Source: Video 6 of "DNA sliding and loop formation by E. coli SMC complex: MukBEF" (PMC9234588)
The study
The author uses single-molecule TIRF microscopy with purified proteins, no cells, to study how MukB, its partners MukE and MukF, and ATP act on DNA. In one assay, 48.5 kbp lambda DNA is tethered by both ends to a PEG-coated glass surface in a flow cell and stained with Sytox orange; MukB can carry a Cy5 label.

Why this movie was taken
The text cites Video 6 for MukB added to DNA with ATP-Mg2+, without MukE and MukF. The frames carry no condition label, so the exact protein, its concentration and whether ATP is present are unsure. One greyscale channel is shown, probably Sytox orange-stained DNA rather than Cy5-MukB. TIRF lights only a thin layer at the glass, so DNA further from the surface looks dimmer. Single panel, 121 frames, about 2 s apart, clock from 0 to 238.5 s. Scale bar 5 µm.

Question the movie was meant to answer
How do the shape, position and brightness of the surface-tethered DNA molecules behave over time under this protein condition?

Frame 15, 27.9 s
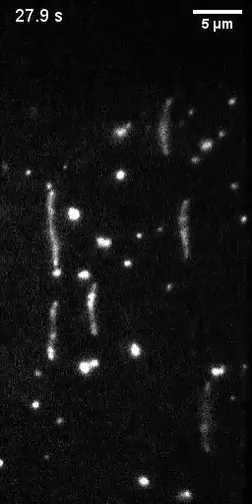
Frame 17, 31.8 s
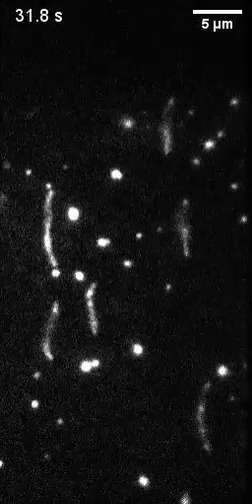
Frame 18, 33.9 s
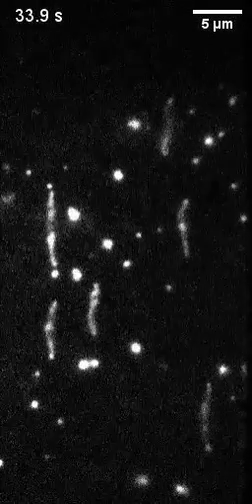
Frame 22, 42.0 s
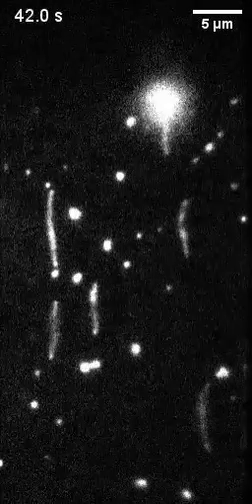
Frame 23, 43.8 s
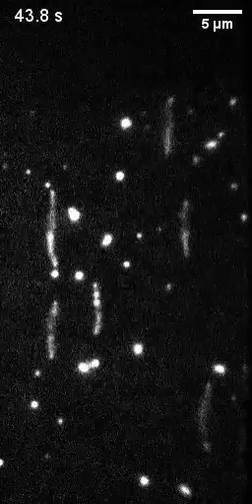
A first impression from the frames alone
Slack DNA becomes quiet and locally clustered within about a minute, with no change in anchor distance. Seen: up to about 25 s the tethers bow to one side and swing between frames, and bright patches dissolve within a few seconds. By 74 to 104 s the strands are straighter, swing less and carry bright patches that last tens of seconds. Established: lambda DNA is about 16 µm long and these spans are 5 to 7.6 µm, so unbridged strands should stay floppy even when flow stops. Inference: easing flow can remove the shared bow but not the random swings, so something takes up slack, probably MukB bridging without MukE and MukF. Contrary reading: dye, salt exchange or weak surface contacts could contribute, and no protein-free control is shown.

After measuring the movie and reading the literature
MukB without ATP tightens and clumps slack DNA
All six loose DNA strands held at both ends straightened and gathered into lasting bright clumps within about one to three minutes, which matches the DNA compaction by MukB without ATP that the paper itself reports for this movie.

No protein-free flow-stop movie was found, and this movie shows DNA only, so its cause is read from the paper's legend and from comparison movies.

The first reader saw slack DNA become quiet and clumped in about a minute with fixed ends. Straightening and lasting clumps are seen in six of six strands; quieter swings are firm in only three. All six start bowed left by 0.46 to 0.78 µm and lose that bow with time constants of 27 to 43 s. The brightness pattern along each strand, at first mostly reshuffled within ten seconds, becomes nearly fixed: ten-second correlation reaches 0.81 to 0.95 by 100 to 150 s in all six. Random swings fall in five of six, but the interval excludes no change in only three. Anchor spans hold in five of six; the sixth is overlapped by a neighbour early.

Fading flow explains much of the straightening, since DNAs held at one end relax over the same half minute. It does not explain the clumps: in five strands the bow was already within about 1 px by 59 to 73 s, yet the pattern kept becoming more fixed.

The file assignment changes the meaning. The movie was presented as MukB with ATP, where the paper sees no compaction. But file numbers run two above the paper's movie numbers: the legends list twenty movies, and four opened files match with that shift. This is Movie S4: 100 nM MukB without ATP, fully compacting DNA in about 150 s. The conflict disappears.

The comparison movies agree, with limits. At 10 nM MukB without ATP, four of four strands make the same change more slowly. With MukBEF and ATP, one strand keeps moving for its 50 s. With MukB and ATP, five of six stay changeable in the later half; one does not, and another was stable early.

The paper states this result: all slack DNA became tight, with bulbs in 149 of 151 molecules at 10 nM (Fig. 2). It cites earlier MukB-only compaction, and other SMC proteins form ATP-independent clusters. The reader's guess of slack uptake by MukB without its partners is well supported; bridging is untested. Surface or dye effects are made unlikely, not excluded, by the scarcity of bulbs at 1 nM MukB or 150 mM salt.

Conclusion: real in its main part, reported in the source paper, low interest.

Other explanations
1. Flow dying away alone, about 3%. For: 6/6 strands bow left and five of six free DNAs trail clearly left by 4-9 px at the start (the sixth by 1.5 px), relaxing together. Against: correlation keeps rising after the bow has gone, and slack DNA in S1 and in 5/6 of S6 keeps scrambling. As a contributor to straightening it is likely.
2. Sticking to glass, or dye/salt exchange, about 4%. For: no protein-free control; cluster places stay fixed. Against: strands still swing 0.9-1.9 px; the paper reports bulbs in 1/60 DNAs at 1 nM MukB and 0/58 at 150 mM NaCl.
3. TIRF depth: adds to brightness (author says so), but gain is only 1.06-1.39-fold; not a full explanation.
4. MukB with ATP doing this: under 2%; wrong file assignment.
5. Drift, bleaching, display: under 1%.

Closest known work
PMC9234588 (opened; source and nearest): same movie, same result. Only the motion and persistence measurements are additional.
PMC4725763 (opened, passages): B. subtilis SMC clusters condense DNA without ATP, faster at higher concentration; different protein, one free DNA end, weak stimulation by ATP.
PMC13539107 (opened, passages): eukaryotic SMCs form ATP-independent clusters on doubly tethered lambda DNA, ascribed to bridging; same geometry, different proteins.
PMC8934648 (opened, passages): MukB alone condenses nicked plasmid without ATP in gels; not real-time single-molecule.
PMC4937444, PMC5709735 (abstracts only): MukB loading on DNA; yeast condensin in tweezers.

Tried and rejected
Swing loss in all six strands: rejected, firm in 3/6 only. Bow loss as proof of slack uptake: confounded, free DNAs relax too. Contradiction of 'ATP inhibits compaction': removed by file numbering. Anchor shortening of low-right: overlapping neighbour. S6 and S1 as perfect controls: S6 has two high-correlation windows (e late, j early), dense strands and no clock; S1 is one strand for 50 s. Cluster fixing after bow loss in the long strand: not counted, its bow was still -2 px at 59-73 s.

